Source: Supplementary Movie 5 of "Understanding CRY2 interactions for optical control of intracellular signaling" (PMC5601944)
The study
CRY2 is a plant photoreceptor that, in blue light, can bind a partner protein, CIB1, and can also bind other CRY2 molecules. The authors alter CRY2 and test how each kind of binding changes, for use as light-controlled tools in cells.

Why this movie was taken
It compares CRY2 versions and fluorescent tags of different size. Living COS7 cells co-express CIB1-GFP-Sec61, which anchors CIB1 on the endoplasmic reticulum (ER) membrane facing the cytosol (GFP not shown), and one red CRY2 fusion. Red shows where CRY2 is. Five labelled panels: top, CRY2wt-mCh and CRY2wt-tdTom; bottom, tdTom-CRY2wt, CRY2low-mCh and CRY2low-tdTom. CRY2wt is the unmutated light-sensing region; CRY2low is a truncated form with three negatively charged residues added at its C-terminus. tdTom is about twice the size of mCh. Epifluorescence, 100x objective. Blue pulses (200 ms) every 2 s; printed clock 0 to 20 s. No scale bar in the frames seen.

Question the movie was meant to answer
Does the distribution of CRY2 in the cell change during blue light, how, and does it differ between the CRY2 versions and tags?

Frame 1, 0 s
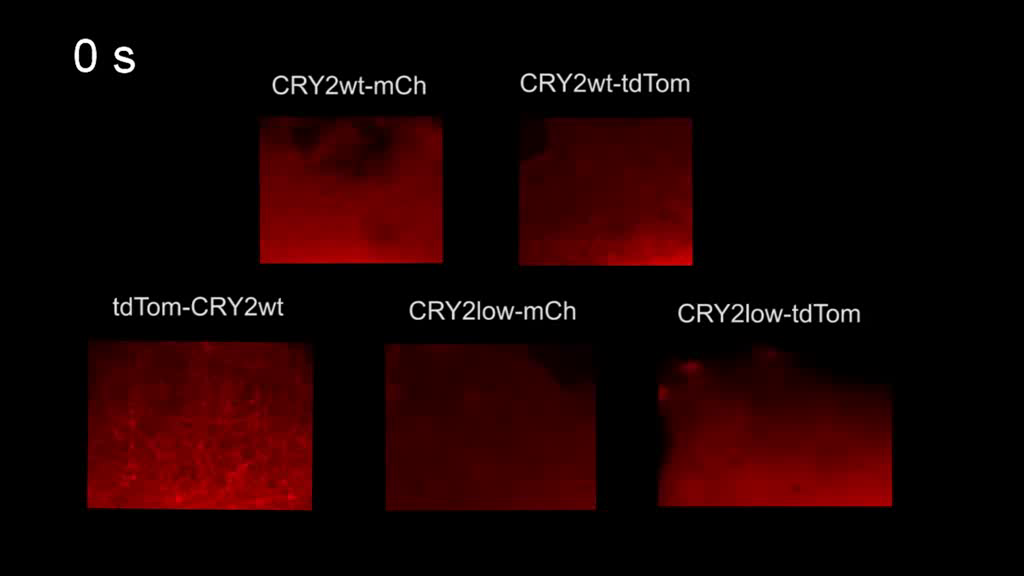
CRY2 is a soluble photoreceptor that shuttles between two kinds of partner. Blue light absorbed by its flavin switches it into an active state, which can bind CIB1, here fixed on the cytosolic face of the ER, or other CRY2 molecules. The first should draw CRY2 out of the cytosol onto the ER network; the second should gather it into clusters, and CRY2 bound side by side on the membrane could do both. The added negative charges in CRY2low probably weaken self-association by repulsion, and bulky tdTom may hinder packing, so the panels test whether recruitment can be kept while clustering is reduced.

At the start, CRY2 is mostly unbound in four of the five cells: both CRY2wt C-terminal fusions and both CRY2low fusions spread smoothly through the cytosol, brightening where the cell is probably thicker, since epifluorescence sums depth. The few bright spots at the CRY2low-tdTom cell margin precede any visible response and may be ruffles or existing aggregates.

tdTom-CRY2wt differs: it already traces a fine mesh with small bright points, resembling ER. Some CRY2 is therefore probably bound to CIB1 already, through dark binding, earlier light exposure or the first pulse; this frame cannot separate these.

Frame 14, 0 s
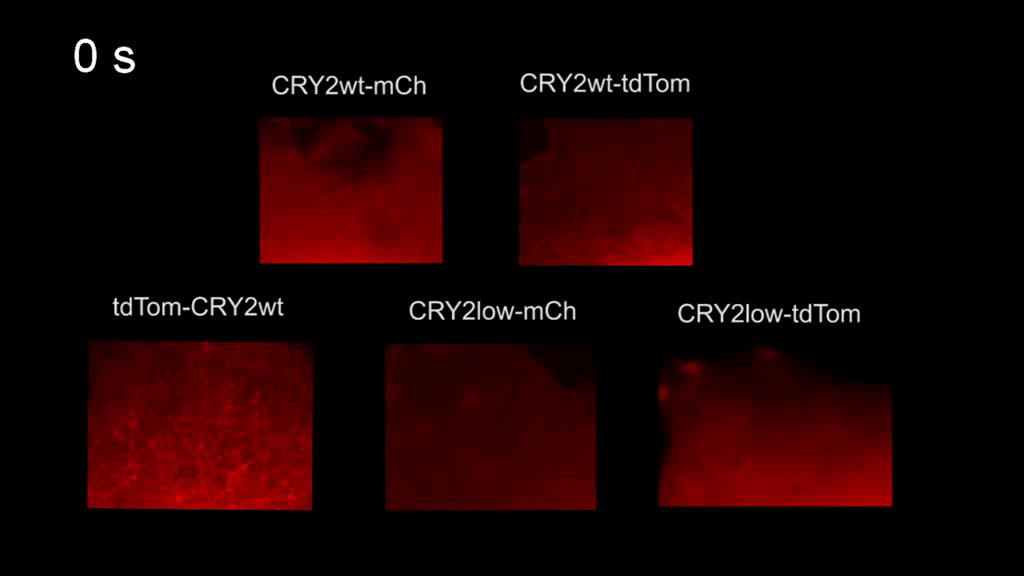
CRY2 remains largely cytosolic in four of the five cells. Both CRY2low fusions and CRY2wt-mCh stay smooth, with no clear network or clusters, so neither CIB1 binding nor self-association has yet moved enough protein to show. CRY2wt-tdTom has only a faint unevenness in its brighter region, too slight to call recruitment. The clock still reads 0 s, so no new image of the cells has been taken.

tdTom-CRY2wt keeps its ER-like mesh, with the same strands and small bright points and the same overall brightness. The slight late sharpening of its strands comes in all five panels together without clock time, so it is a refresh of the video and not ER movement or new CIB1 binding. Its persistent mesh still suggests that part of the CRY2 is bound to the ER before any visible response, though this cell lacks a clean unbound baseline.

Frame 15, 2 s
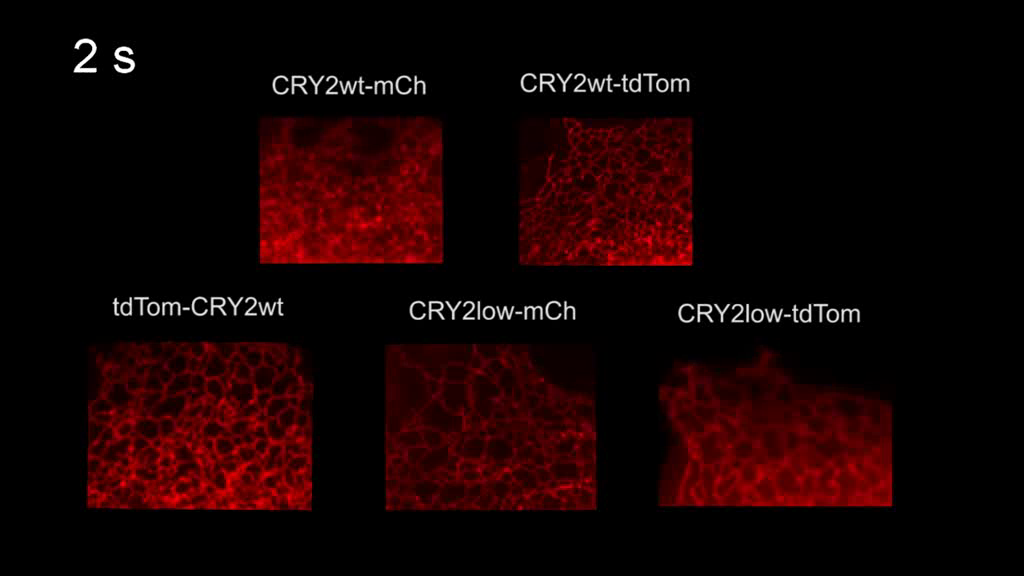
Blue light has switched CRY2 into its CIB1-binding form, and within one clock step it has left the smooth cytosolic pool in all five cells. In four of them it now marks polygons of fine tubules meeting at junctions, typical of peripheral ER, and the spaces between tubules darken as free CRY2 is depleted. Such speed is plausible because soluble CRY2 needs to diffuse only a short way to the nearest tubule, where CIB1 captures it.

Both CRY2low fusions trace the network, so the added charges do not prevent CIB1 binding, and neither tag nor its position blocks it. CRY2wt-mCh is less resolved: it is mottled rather than drawn as clear polygons, which could be dense, blurred ER or early clustering. It and CRY2low-tdTom keep the most haze, with the gaps at about 70 to 75% of their starting brightness, from unbound protein or out-of-focus ER. No cell yet shows distinct clusters.

tdTom-CRY2wt sharpens strongly along the same network that was faintly visible at 0 s. That mesh was therefore ER carrying some CRY2 already, while most of the protein was still free.

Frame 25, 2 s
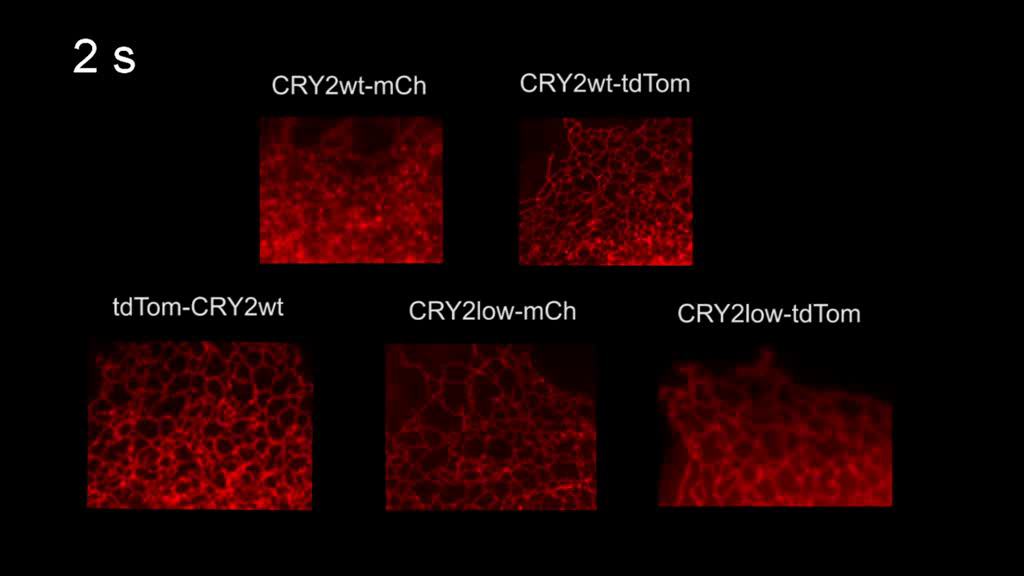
CRY2 stays captured on the ER, and the clock still reads 2 s, so this interval shows one moment of the cells and no new binding or clustering. Four cells keep their tubule networks. The slight late change, crisper tubules and darker spaces in CRY2low-tdTom and finer grain in CRY2wt-mCh, appears in all the panels at once while each cell's brightness stays the same, so it is a video refresh and not further capture by CIB1.

CRY2wt-mCh has been mottled since the start of this clock step, and its late graininess adds nothing to that. The mottling could be crowded ER with CRY2 spread along it, or small assemblies already forming on the membrane; single tubules are not resolved well enough here to decide. CRY2wt-tdTom, tdTom-CRY2wt and CRY2low-mCh keep continuous tubules. CIB1 binding therefore still dominates what can be seen, and the constructs do not yet separate clearly by clustering.

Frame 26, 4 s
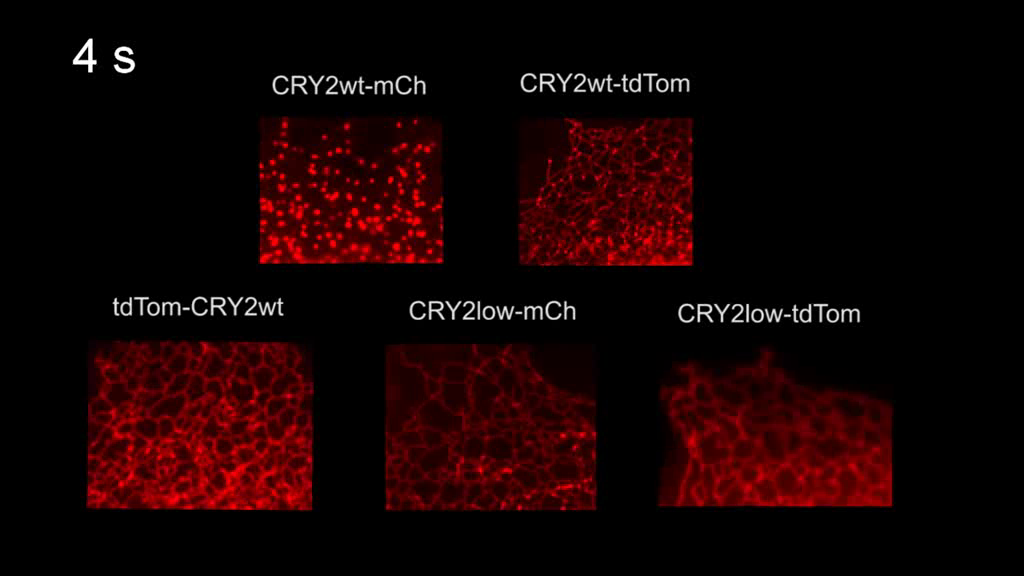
CRY2 self-association now separates the constructs. In CRY2wt-mCh, CRY2 has condensed within one clock step into about 120 bright, round clusters, while the mesh and haze between them fade. CIB1 had probably concentrated active CRY2 on the ER surface, where proteins sliding along the membrane meet and bind, with free CRY2 joining; in a companion movie, CRY2wt-mCh without CIB1 forms no visible clusters even over 500 s. Many clusters lie where the mottling at 2 s was already brighter, so they grew from dense ER or from small assemblies already present. The lost mesh need not mean lost ER, because this channel shows only CRY2.

CRY2wt-tdTom keeps its tubules but gains small beads along them, so the larger tag probably limits cluster growth. CRY2low-mCh also gains puncta, nearly all in the denser network away from the cell edge, so self-association is weakened but not abolished. tdTom-CRY2wt stays largely continuous; its cell and the spaces between tubules brighten together by about a fifth, more likely a focus or exposure change than new protein. CRY2low-tdTom shows a clearer mesh without distinct clusters. With one cell per construct, expression differences could contribute.

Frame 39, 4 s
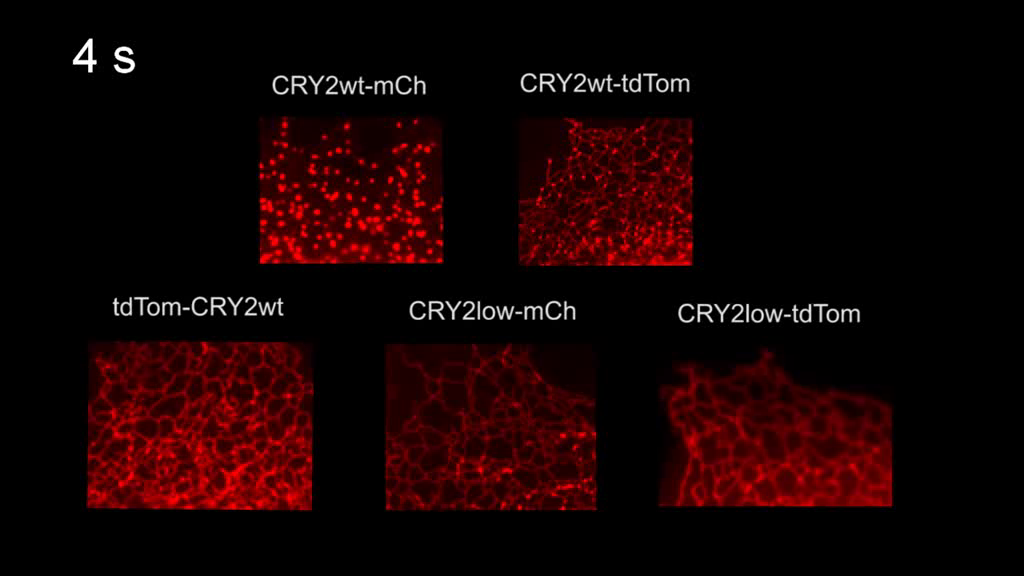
CRY2 holds the states it had reached, with CRY2wt-mCh in clusters, CRY2wt-tdTom beaded along its tubules and CRY2low-tdTom spread along the ER network. The CRY2wt-mCh clusters keep their positions and sizes, but the clock has not advanced, so this says nothing about whether growth or fusion has stopped.

The only change comes late, when fine points and tubules become crisper in all five cells together. With no clock time behind it this is a video refresh, not new self-association. The sharper view is still useful: the brightest CRY2low-mCh puncta lie mostly in the denser ER away from the thin cell edge, some in rows along tubules, while the network near the edge carries only a few faint points that may be tubule junctions. Residual self-association of CIB1-bound CRY2 therefore seems favoured where the ER is crowded, although overlapping tubules would look brighter there too. tdTom-CRY2wt tubules remain continuous, so CIB1 binding still dominates in that cell.

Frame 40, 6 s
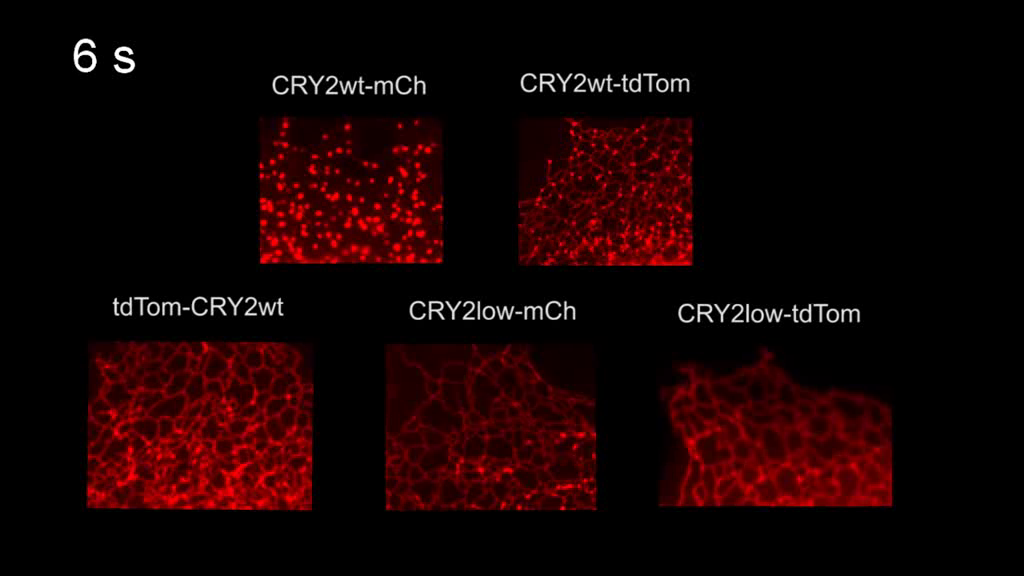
CRY2wt-tdTom is now where self-association advances most clearly: its beads along the ER become brighter and rounder while the tubules between them dim. CIB1-bound CRY2 is probably gathering from neighbouring membrane, with any remaining free CRY2 joining. The network remains visible, so the larger tag seems to slow or limit clustering rather than prevent it.

CRY2wt-mCh changes little across this full clock step. Its clusters shift slightly but mostly keep their number and size, suggesting that the fast phase ended by 4 s, probably because little unclustered CRY2 remained nearby. One close pair becomes a single larger body, so neighbouring clusters may be able to fuse, although overlap below the resolution could look the same.

In tdTom-CRY2wt, the ER itself remodels: several polygons change shape or open wider, as tubules slide and junctions move. CRY2 stays mostly spread along them, but a few junctions and short stretches are now brighter, perhaps the first uneven gathering. CRY2low-tdTom keeps continuous tubules, and CRY2low-mCh retains its brighter puncta.

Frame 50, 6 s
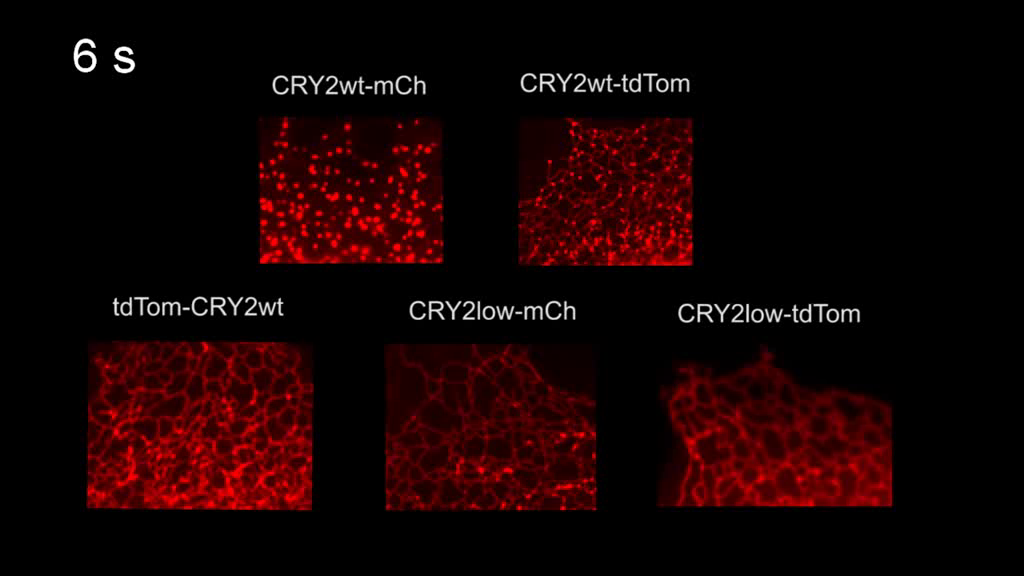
CRY2 stays where it was, and the clock has not advanced: CRY2wt-mCh remains in separate clusters, CRY2wt-tdTom in beads along a dimmer network, and tdTom-CRY2wt and CRY2low-tdTom mostly along continuous ER tubules. No clusters can be seen to fuse or dissolve, which fits CIB1 holding CRY2 on the membrane but cannot show whether the distribution has reached a steady state.

At the end, tubules look finer in several cells, CRY2wt-mCh clusters look slightly crisper, and faint points return along CRY2low-mCh tubules. Different constructs sharpening together without new clock time means a video refresh, not renewed self-association. The brighter CRY2low-mCh puncta persist in the denser part of its network, still consistent with weak residual self-association. The sharper view also shows tdTom-CRY2wt with brighter spots at some junctions on otherwise unbroken tubules.

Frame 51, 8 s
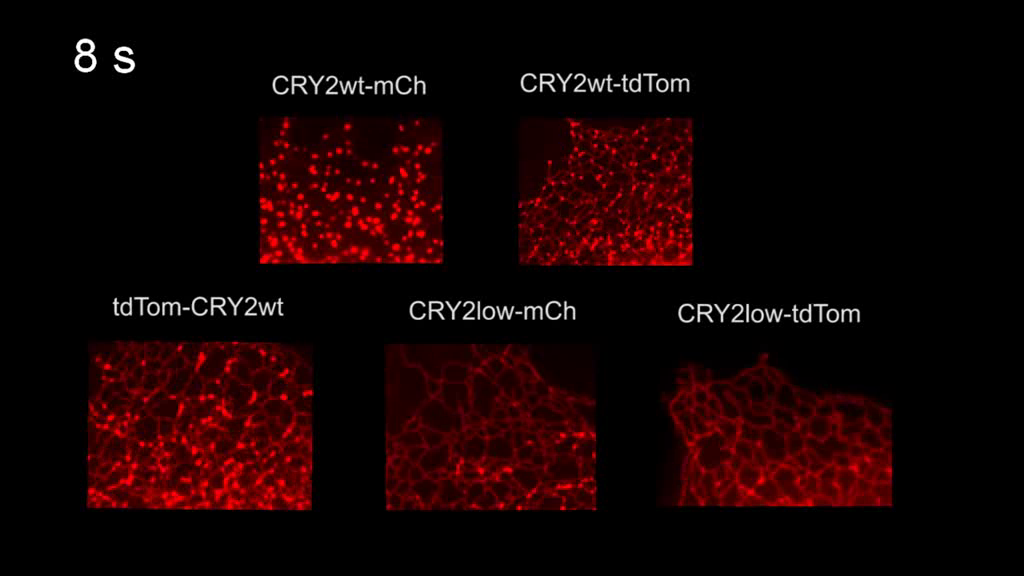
CRY2 self-association now takes hold in tdTom-CRY2wt, later than in CRY2wt-mCh. CRY2 that had run mostly continuously along the ER has gathered into many bright points and short rods, while the tubules between them dim. This fits CIB1-bound CRY2 sliding along the membrane into clusters; the rods may be clusters elongated along a tubule, or several too close to resolve. Clustering in this cell was therefore delayed, not prevented. The N-terminal tdTom may slow CRY2 contacts until enough protein has accumulated, but lower expression could cause the same lag.

The suddenness is less certain than the change itself. The ER in this cell is displaced several times more than in earlier steps, so a focus change or a longer gap than 2 s may lie between the two images. In CRY2low-tdTom the network also shifts unusually far and its tubules turn from broad and hazy to fine while the cell dims by about an eighth, which points to refocusing more than to new binding. Its CRY2 still follows continuous tubules.

CRY2wt-mCh changes little, CRY2wt-tdTom beads brighten slightly, and CRY2low-mCh gains no clear new puncta. CRY2low therefore still limits clustering while permitting CIB1 binding.

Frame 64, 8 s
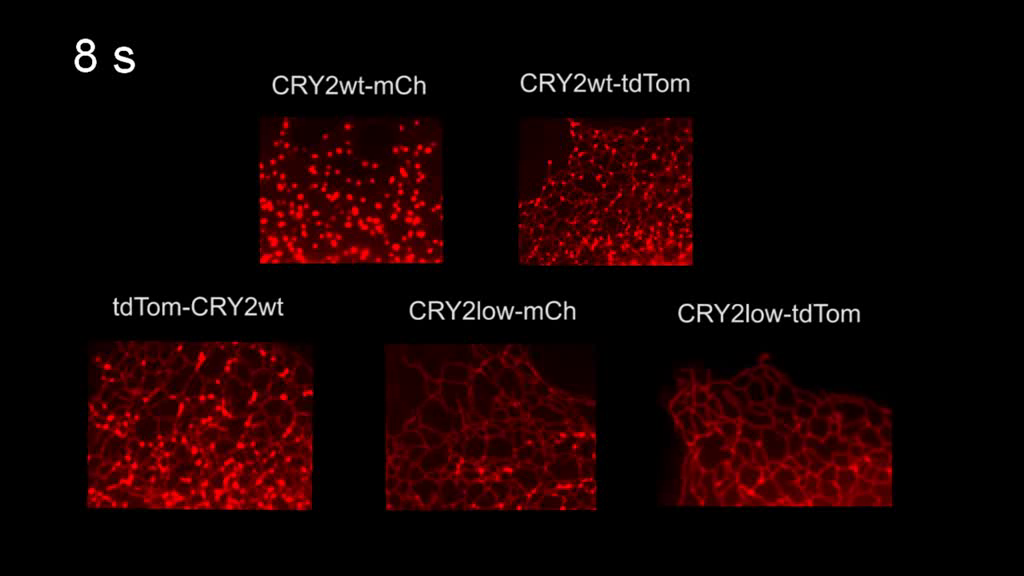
CRY2 keeps the arrangement it reached at the start of this clock step, and the clock has not advanced. The new tdTom-CRY2wt clusters, including the short rods, stay in place with faint tubules still joining them. This shows that CRY2 remains partly spread along the ER, but not whether clustering is complete. CRY2wt-mCh stays in separate clusters with no visible fusion, CRY2wt-tdTom in beads along its network, and CRY2low-tdTom along continuous tubules.

The late changes are slight: tubules look finer in several cells, and the bright streaks in CRY2low-mCh look more like rows of small points. Because they appear together without new clock time, they probably reflect a video refresh and not renewed binding. The CRY2low-mCh puncta remain few and still fit weak residual self-association, though their exact shapes should not be trusted.

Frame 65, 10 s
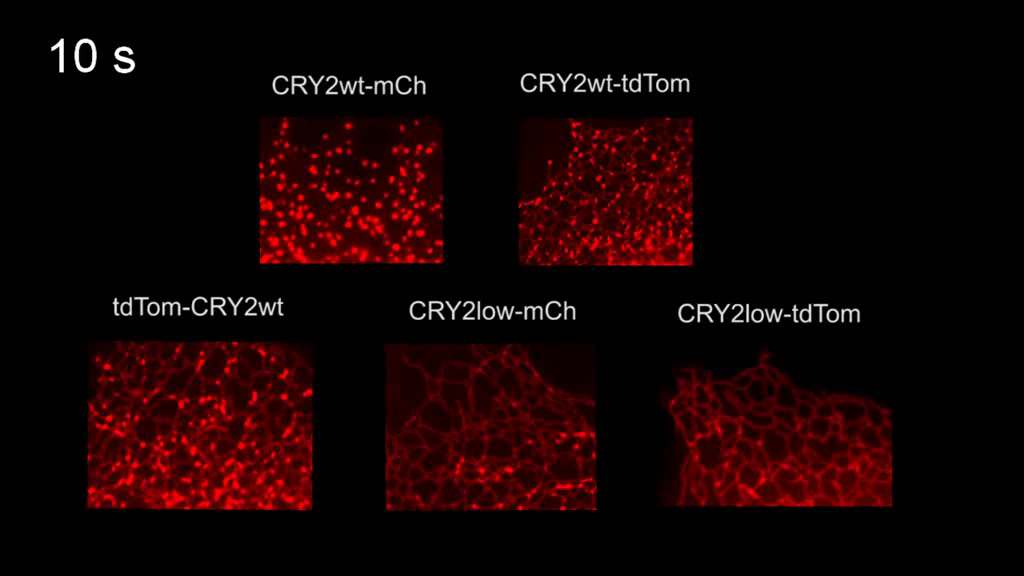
CRY2 clustering in tdTom-CRY2wt has slowed after its onset at 8 s, and the clusters now mainly rearrange along the ER. Most bright points and rods can still be found near their earlier positions, with tubules visible between them. One rod shortens into a more compact point, while two neighbouring points become part of a short, curved row. Clusters tethered through CIB1 would probably slide along a tubule or be carried as it bends, though rods changing focus could look similar. Enough CRY2 remains along the tubules that supply alone probably does not explain the slowing; mobility or the large tag may limit further growth.

CRY2wt-mCh clusters barely move or change size. CRY2wt-tdTom is still condensing slowly: its beads gain a little brightness as the network between them fades slightly. CRY2low-mCh gains few if any new puncta, but those it has become somewhat brighter, so its weak self-association also continues. CRY2low-tdTom remains on continuous tubules as polygons shift slightly; a few brighter spots lie mostly where tubules meet, so they are weak evidence for self-association.

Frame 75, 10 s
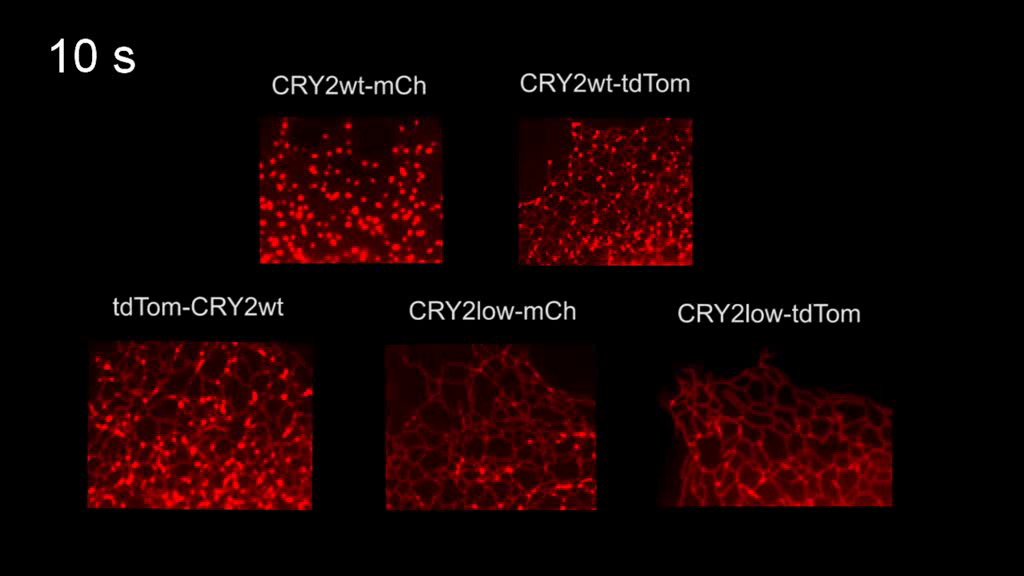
CRY2 keeps the distribution it had at the start of this clock step, and the clock has not advanced. CRY2wt-mCh stays in separate clusters with no visible fusion, CRY2wt-tdTom in beads along its network, and tdTom-CRY2wt in points and short rods with tubules still visible between them. This adds no evidence about whether clustering in tdTom-CRY2wt has finished.

The one local change comes late, in CRY2low-mCh: a short tubule segment toward the thin edge of the cell, previously faint and smooth, breaks into two or three small points, and nearby tubules look finer. CIB1-bound CRY2 could be gathering weakly there, or the tubule could have bent. However, similar late changes at earlier steps came and went, and other cells sharpen together here, so a video refresh is more likely. CRY2low-tdTom remains along continuous tubules, still consistent with CIB1 binding and little self-association.

